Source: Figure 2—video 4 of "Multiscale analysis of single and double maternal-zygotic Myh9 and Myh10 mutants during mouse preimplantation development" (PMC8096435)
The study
The authors remove the non-muscle myosin II heavy chains MYH9 and MYH10, singly or together, from mouse embryos and film preimplantation development. Some mutants have altered cell numbers, so they also change cell number in wild-type embryos by fusing cells (blastomeres).

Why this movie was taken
It separates the effect of cell number from that of impaired contractility. Wild-type embryos were fused at the 4-cell stage with a Sendai virus envelope (HVJ-E) kit. Four panels: top left, control (four cells); top right, ¾ cell number (three cells); bottom left, ½ cell number after fusion of two pairs of cells; bottom right, ½ cell number after fusion of three cells, leaving two unequal cells. Greyscale images that look like transmitted light; no fluorescent marker is stated. One image every 30 min, printed clock from -7.0 h to 37.5 h; 0 h is the last division of the third wave of cleavages. Scale bar 20 µm.

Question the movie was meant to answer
Does starting from fewer, larger cells change how the embryo develops, in shape and in timing?

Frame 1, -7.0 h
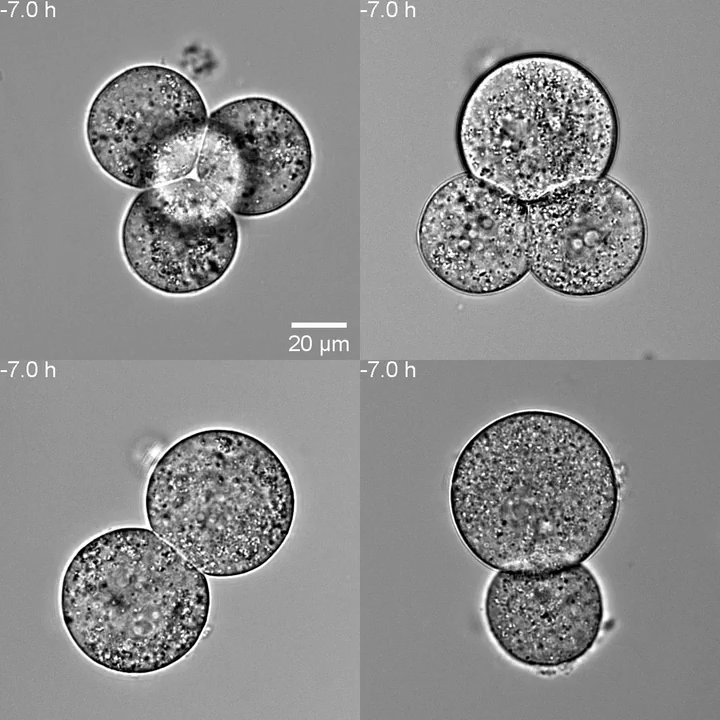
These are mouse embryos at the 4-cell stage, before compaction, whose cells (blastomeres) divide without growing, so cleavage partitions a fixed volume. Normally, after the third cleavage, actomyosin contractility at the free cell surface, with E-cadherin adhesion, pulls blastomeres together. Outer cells then polarise and become trophectoderm, some cells move inside to form the inner cell mass, and fluid pumped between cells opens the blastocoel. Fusion pools cytoplasm and genomes, lowering cell number while leaving total material and myosin genes intact. The experiment therefore asks whether these events follow developmental time or depend on how many cells there are and how large.

At present, adhesion is weak relative to surface tension: every blastomere is nearly spherical, with deep clefts and small contacts. The control's four cells form a tetrahedron, the fourth lying out of focus over the other three. Fusion looks complete, since each enlarged cell has one smooth outline and no internal boundary. Diameters fit conserved volume: about 42 µm for unfused cells, 53 µm for each cell of the equal pair, and 59 µm beside 41 µm in the unequal pair, close to the cube-root scaling expected for two- and threefold volumes. Whether fused cells still hold separate nuclei cannot be resolved reliably here.

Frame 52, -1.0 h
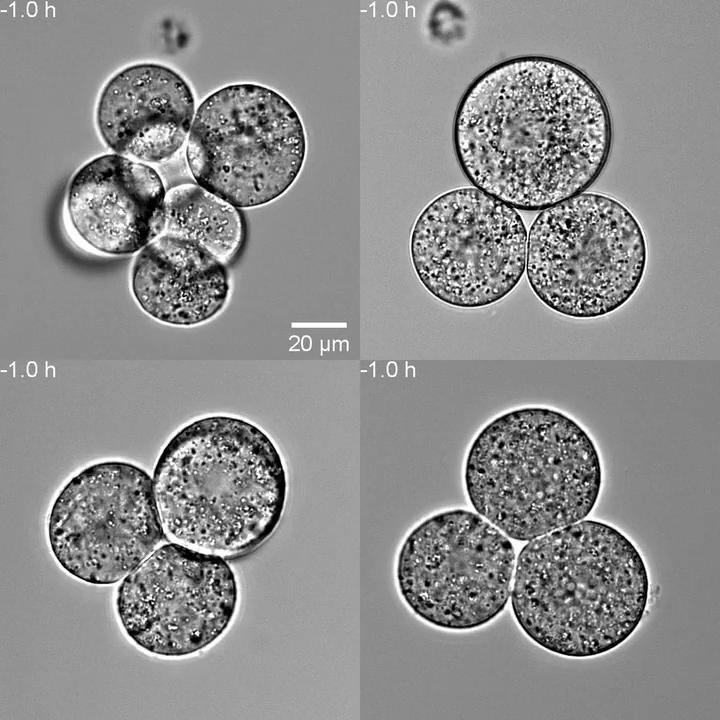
The embryos are entering the third cleavage wave, and the fused cells divide like ordinary blastomeres. In the unequal pair, the triple-volume cell is furrowed at -3.0 h and has become two cells by -2.5 h, while its unfused neighbour waits. Its daughters are about 48 µm across, as halving predicts, and share the cytoplasm nearly equally despite the pooled genomes. Mouse blastomeres at this stage lack centrioles, and in tetraploid ones two spindles usually fuse into a single bipolar spindle (PMC6811537); the same probably happens here.

The control starts just as early: one of its four cells has divided by -3.0 h, and a second by -1.0 h, giving daughters of about 34 µm. One cell of the equal pair has split by -1.0 h; the other has no clear furrow. The ¾ embryo still has three cells; rounder outlines and smaller contacts suggest mitotic rounding.

Size therefore does not block cleavage. Each clock is apparently aligned to its own embryo's last third-wave division, so similar timing is partly built in. No compaction is visible.

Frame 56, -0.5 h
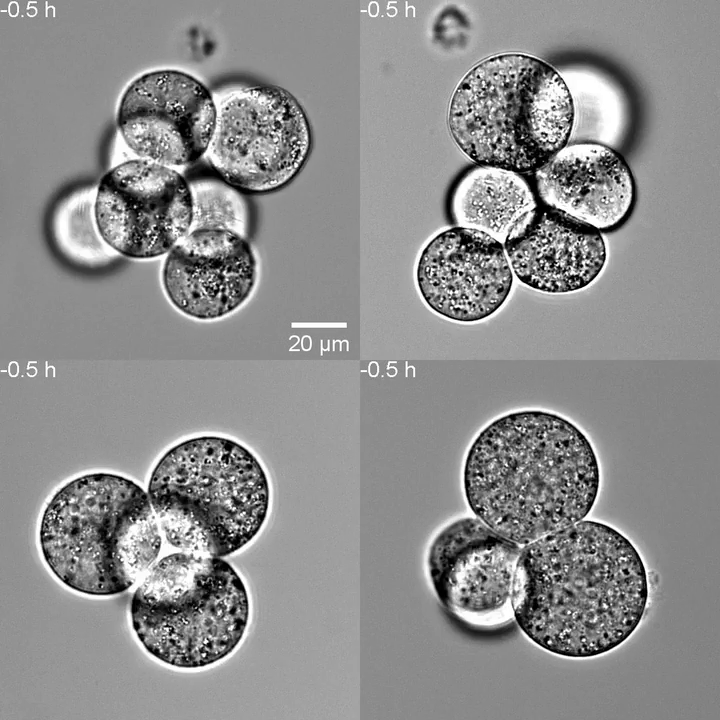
The third cleavage wave now sweeps through the ¾ embryo: its double-volume cell and both unfused cells all divide within this 30 min interval. Three cells become six, two large and four small, and the large daughter in focus is about 45 µm across against about 34 µm for the small ones. This confirms the mitotic rounding suspected earlier; the granule-poor patches in those cells at -1.0 h were probably spindle regions excluding organelles. A fused cell keeping pace with unfused neighbours suggests that doubling volume and genome together barely shifts the timing of this division.

The second cell of the equal pair has also split, giving four cells of about 43 µm, one lying over the central junction. In the unequal pair, the unfused cell has now divided roughly along the viewing axis, about 2 h after its triple-volume neighbour. The control has seven cells or so: one blastomere about 38 µm across is still a single rounded body, so its wave is not finished.

Cells remain rounded with deep clefts, so compaction has not begun.

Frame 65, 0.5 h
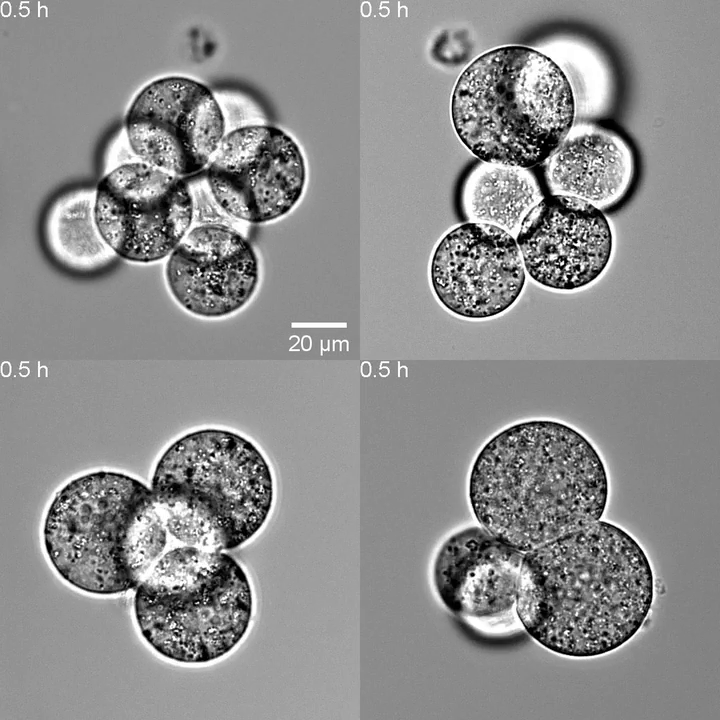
The control completes the third cleavage wave: its last undivided blastomere separates into two by 0.0 h, and all eight cells can now be told apart, four in focus and four above or below.

The fused embryos have settled into early interphase with no further divisions: six cells in the ¾ embryo and four in each ½ embryo. In the ¾ embryo, the small cells pressed together at -0.5 h, probably sisters, round up within 30 min and their shared flat face shrinks. Cytokinesis probably left them briefly pushed together, and cortical tension then outweighed weak adhesion.

Deep clefts persist in every embryo, so finishing the division does not by itself trigger compaction. In normal embryos it follows over several hours, as tension falls at cell contacts and adhesion reinforces them.

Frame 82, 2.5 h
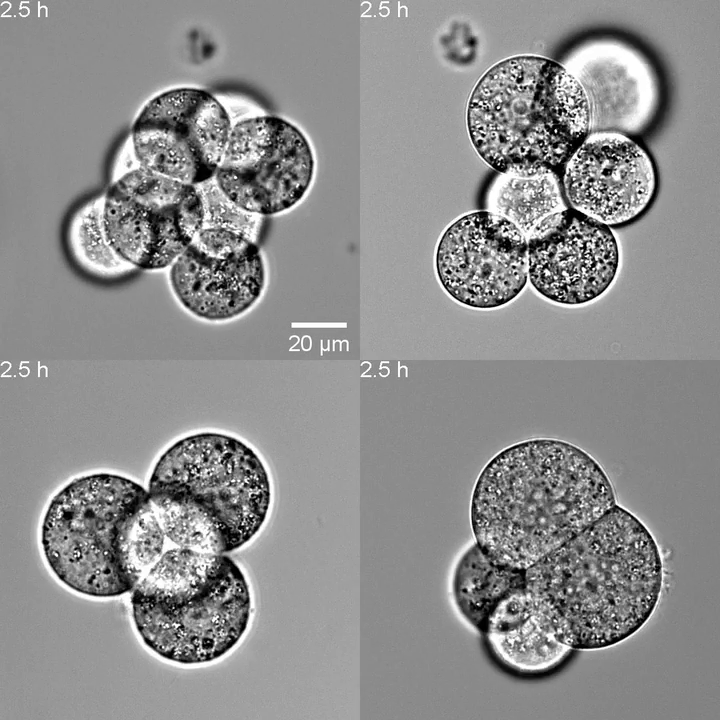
Adhesion is starting to win over surface tension in the embryo made from the unequal pair, an early sign of compaction. Its two large daughters spread gradually onto each other: their shared face becomes straight and sharp, lengthening from roughly 31 to 40 µm, while the cleft at its outer end opens wider. Reduced cortical tension at the contact, with E-cadherin holding the membranes together, probably drives this. These cells divided about 5 h ago, 2 h before their small neighbours, so the head start may explain it better than size does; some tilting into focus could also contribute.

The other embryos still have deep clefts. In the ¾ embryo, small cells roll past one another and the two lowest regain a modest flat face, so weak contacts still permit rearrangement.

Ring-like bodies now show within several large cells, a single one in the ¾ embryo and clusters in the triple-volume daughters. They are probably nucleolar structures, consistent with interphase, but nuclear number remains unresolved. No cell divides.

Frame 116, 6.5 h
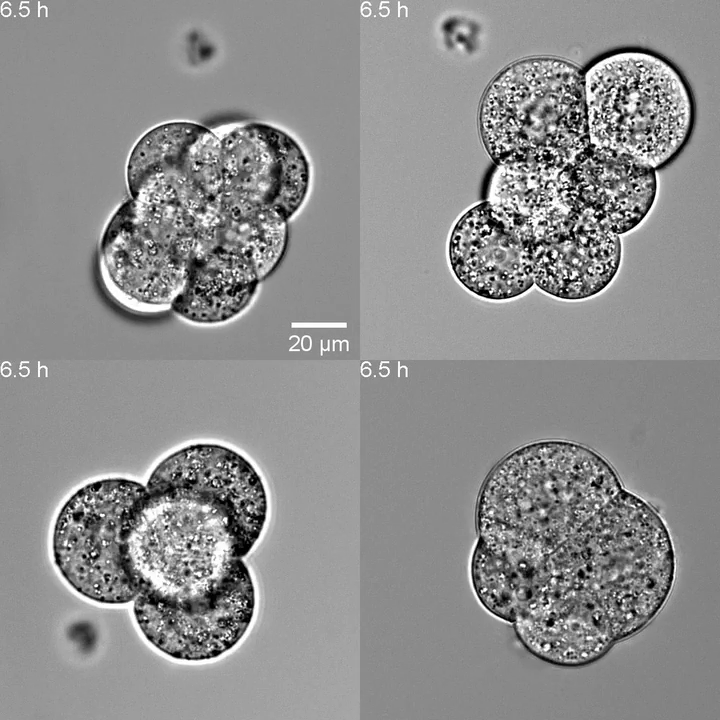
Compaction is now under way in all four embryos, so neither fewer nor larger cells prevent it. The control draws in progressively, its short axis from roughly 81 to 69 µm and its long axis from 103 to 96 µm, as its eight blastomeres spread over one another and several clefts become shallow. In the ¾ embryo, the two large cells build a straight contact mainly after 4.5 h, and the small pair flattens together, although the embryo stays elongated. The equal-pair embryo lags in outline, keeping sharp notches, yet its cells also spread: the open gap where three of them meet closes by about 3.5 h, and the cell lying over it broadens.

The unequal-pair embryo remains furthest ahead: its small cells spread against the large ones and the outer notches open into a nearly continuous contour. This supports real compaction at 2.5 h rather than tilting alone. Its dividing line fades, probably because the interface tilts or the membranes appose more closely.

Earlier measurements in mouse embryos attribute compaction mainly to rising actomyosin tension at the free surface, while cadherin-based contacts keep tension low there. Pooled cytoplasm probably preserves that balance. No cell visibly divides.

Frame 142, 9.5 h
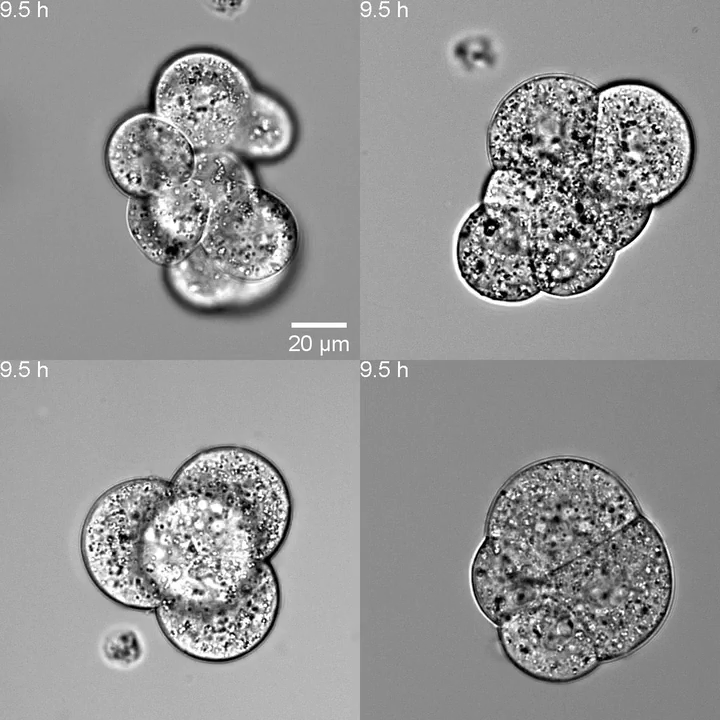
The control stays compact until 8.5 h and then abruptly loosens, probably by mitotic rounding at the start of its fourth cleavage wave. By 9.0 h its contour becomes knobbly, and by 9.5 h most blastomeres are round, still about 30–36 µm across as undivided eight-cell blastomeres are, and joined by smaller contacts. Blastomeres of compacted mouse embryos are known to round up and bulge out when they divide (PMC2781390), and many doing so together fits a near-synchronous wave. No furrow is visible yet. Handling is an alternative, since debris beside three embryos and the focus also shift at this step, but shear would not be expected to round cells throughout the group.

The fused embryos hold together. The ¾ embryo continues to compact, shortening from about 115 to 106 µm along its long axis as its large cells flatten against each other and the small cells. The unequal pair's long contact is clearly visible again, so its fading reflected tilt or focus, and its outline has largely stabilised. The equal-pair embryo keeps its notches, with slight flattening. No cell visibly divides.

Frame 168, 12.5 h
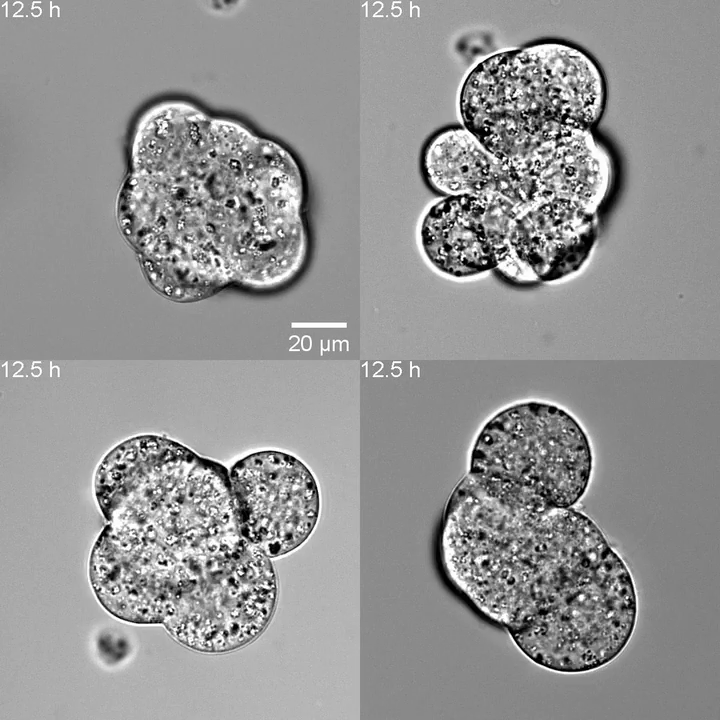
The fourth cleavage wave runs through all four embryos, and cells give up adhesion to divide. The control goes first: by 10.0 h it has daughters about 27 µm across, as halving predicts, confirming that its loosening was near-synchronous mitotic rounding. They spread back together from 10.5 h, leaving a compact mass with shallow notches by 12.5 h. Contractility probably returns from the mitotic cortex to the free surface as contacts regrow.

The ¾ embryo's small cells divide around 10.5–11.0 h, but its large cells later, at least one by 11.5 h, although all were born within the same 30 min. The unequal pair's embryo loses its smooth outline as large cells round up and apparently divide around 11.5–12.0 h, about 14 h after birth; the equal pair's starts near 12.0 h, about 12.5–13 h after birth, with daughters of about 35 µm. Fusion may therefore lengthen the cycle. The control's earliest-born cells also waited about 13 h, however, so cells within an embryo may partly keep step, and size is not the only influence.

Overlap prevents full counts. Cleavage continues at reduced cell number, with the fused embryos not yet recompacted.

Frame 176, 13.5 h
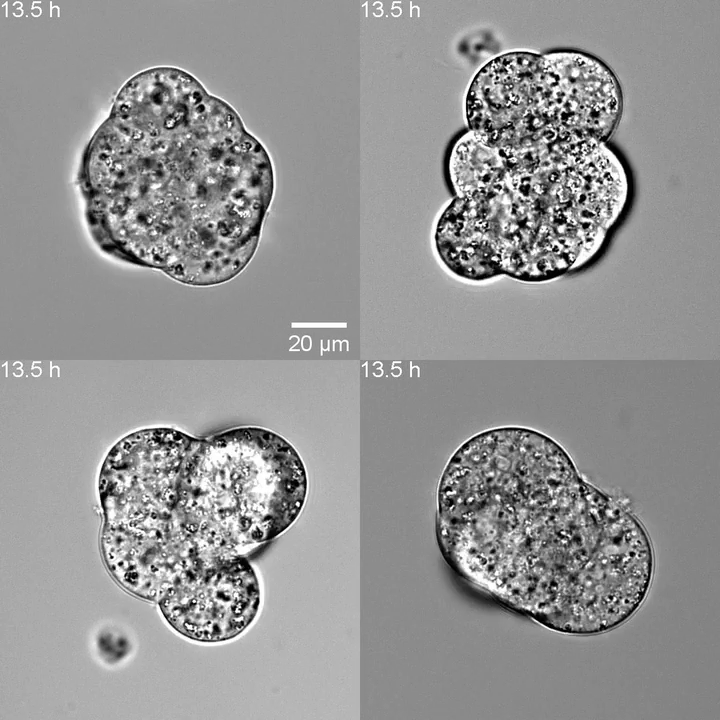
The fused embryos now re-adhere after the fourth cleavage, as the control did from 10.5 h, so larger cells recover contacts after mitosis too. The unequal-pair embryo is fastest: by 13.0 h its protruding round cell has spread onto its neighbours, the notches beside it have largely flattened, and by 13.5 h the embryo has shortened from roughly 105 to 91 µm. The later change is mostly turning. In the ¾ embryo, gaps among the small cells close by 13.0 h and the protruding cells are drawn in. Two overlapping outlines at one end are probably daughters of a large cell.

The equal-pair embryo lags because it is probably still finishing its fourth wave. Its last large cell, about 44 µm across at 12.5 h, has given way by 13.0 h to rounded cells of about 37 µm, though the group rearranges abruptly and no furrow is caught. Two of its earlier daughters flatten along one flank, but a deep cleft remains beside the newest cell.

Initial compaction took hours, so this quick recovery suggests that cortical tension and E-cadherin adhesion are already primed, and cells need only leave mitosis. The control stays compact while rolling or shifting focus.

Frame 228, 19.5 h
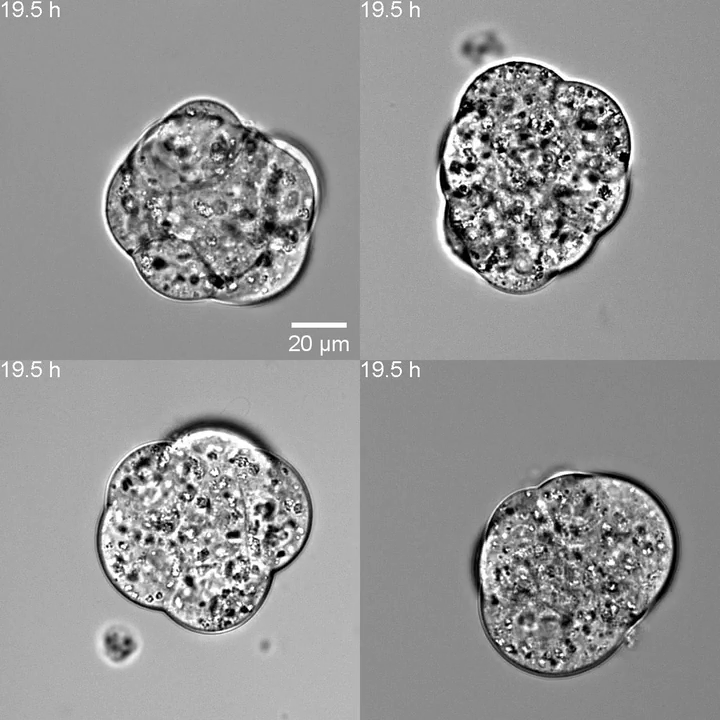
The fused embryos complete their second compaction, so larger cells can draw nearly as tight as control cells. In the ¾ embryo the waist fills in mainly by 16.5 h, leaving shallow notches at almost unchanged length (about 85 µm). The equal pair's remaining deep cleft closes mostly within the first hour, then eases slowly into a lobed mass. Fast closure followed by a plateau fits tension at the free surface coming to balance adhesion.

The unequal pair's embryo briefly bulges a round cell about 20 µm wide at 14.5 h, with a second out-of-focus body beside it. These may be late-dividing descendants of the unfused cell, though turning could also have exposed them. The round cell is drawn in by 15.0 h, leaving a broad bump that flattens more slowly, and the embryo rounds up while rotating.

In the control, sharp curved boundaries appear inside by 19.5 h, probably outer cells spreading over others; early fluid pockets are possible. No embryo has a clear blastocoel yet.

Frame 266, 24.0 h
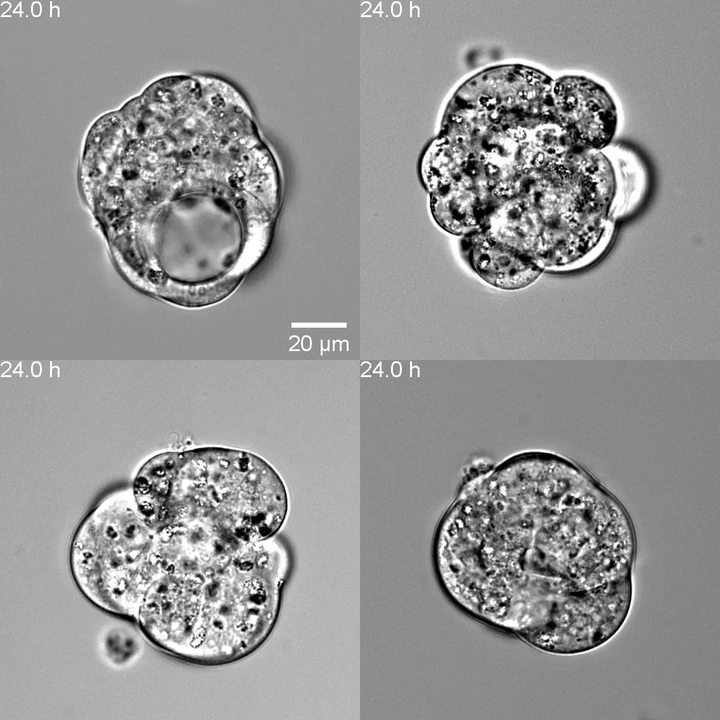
The control now opens a blastocoel, while the fused embryos are still dividing. Its outer cells first round up for the fifth cleavage, bulging out from 20.0 h, about 10 h after the fourth wave, and most are drawn back as a small cavity becomes clear, eccentrically, by 23.0 h. The cavity widens from roughly 24 to 31 µm by 24.0 h, stretching a thin outer layer. In normal embryos, trophectoderm Na⁺/K⁺-ATPase draws in water osmotically while tight junctions retain it (PMC3162003). No pocket persisted from 19.5 h, so those internal boundaries were probably cell edges.

The ¾ embryo loses compaction from about 21.5 h as cells round and small ones separate, probably its fifth wave. The equal pair follows mainly between 23.0 and 24.0 h, when deep clefts reopen; its roughly 12 h cycle suggests larger cells lengthen interphase. The unequal pair holds straight internal contacts until 23.0 h, then a deep cleft splits it at 23.5 h as a large cell arches away, and has mostly closed by 24.0 h. This probably starts its own fifth wave, though no furrow is caught.

No fused embryo has a clear blastocoel, but a single time point cannot yet separate delay from failure.

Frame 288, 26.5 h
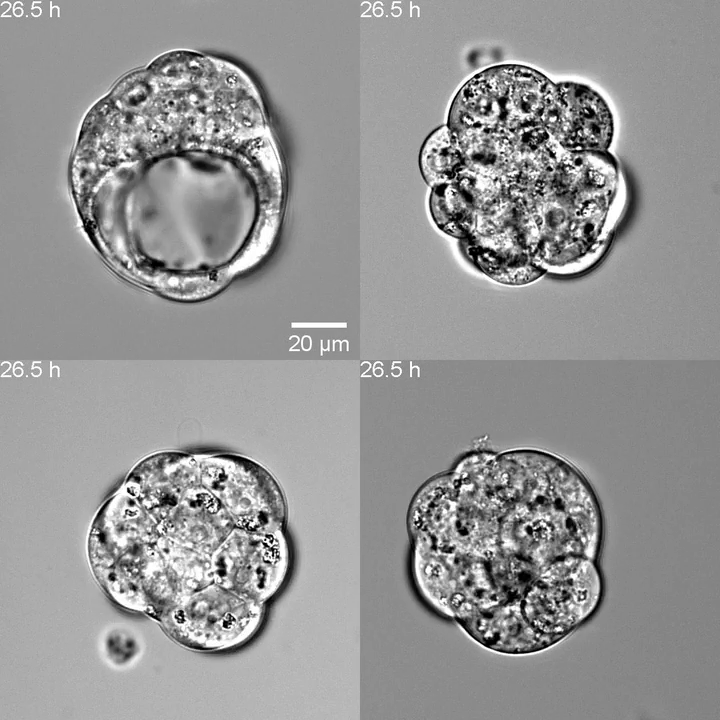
The control blastocoel inflates steadily, widening from about 31 to 46 µm and enlarging the whole embryo from roughly 85 to 93 µm in length. The embryo is now an early blastocyst: cells gathered at one pole, probably including the future inner cell mass, face a stretched outer layer. Growth without collapse fits continued fluid pumping behind a sealed epithelium. A pale compartment beside the cavity may be a second fluid pocket, an out-of-focus part of the same cavity, or a curved cell.

The equal-pair embryo finishes its apparent fifth wave quickly. Its deep clefts become shallow by 25.0 h, smaller cells emerge, and one that bulges at 25.5 h is partly drawn back by 26.5 h, leaving a mosaic with straight contacts and a few notches. The ¾ embryo regains less adhesion: one protruding cell is pulled in, but the small cells remain round. The unequal pair's embryo stays closed after its cleft at 23.5 h, then loosens again from 25.5 h as cells about 28 µm across bulge, so its apparent fifth wave is spread over some 3 h.

No fused embryo shows a clear cavity, about 3.5 h after the control's appeared, but delay remains possible.

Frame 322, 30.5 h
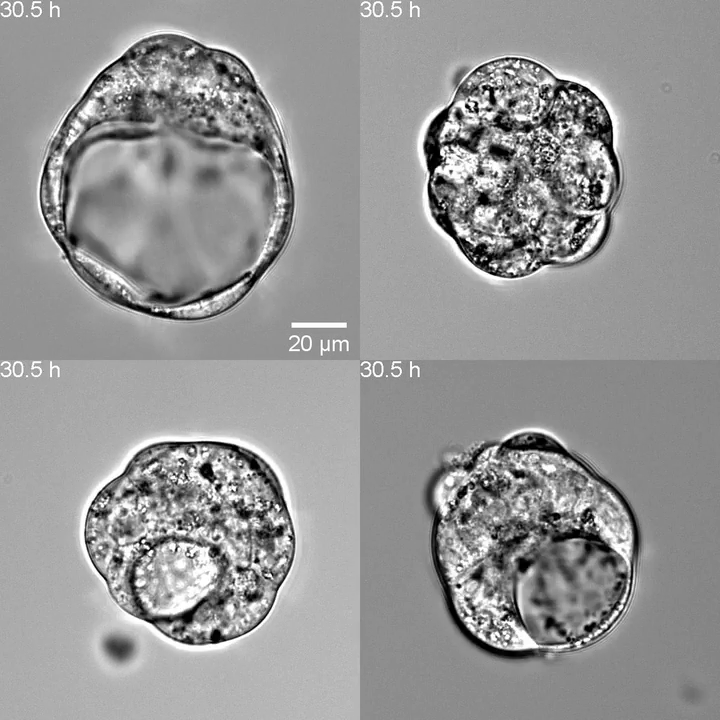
Two of the fused embryos now open fluid-filled spaces, so low cell number does not prevent fluid accumulation. The unequal pair's embryo recompacts by 27.0–27.5 h and shows a bounded cavity by 28.5 h that widens from about 33 to 41 µm, facing a thin outer layer. In the equal pair, a pocket about 20 µm wide appears at 30.0 h and reaches about 32 µm by 30.5 h. Both are smoothly rounded, and an intracellular vacuole cannot yet be excluded in either. The unfused-size descendants probably supply the small cells left bulging outside the unequal pair's cavitating mass.

The ¾ embryo draws in its small cells, mainly after 28.5 h, but shows no cavity, so cavity order does not simply follow cell number.

In the control, the boundary of the pale side compartment is lost at 27.5 h, but the focal plane changes then and the combined fluid width hardly does (about 62–65 µm), so this was probably one lumen with a cell edge across it. The cavity reaches about 74 µm as the trophectoderm stretches and the inner mass flattens against one pole; expansion slows after 29.0 h.

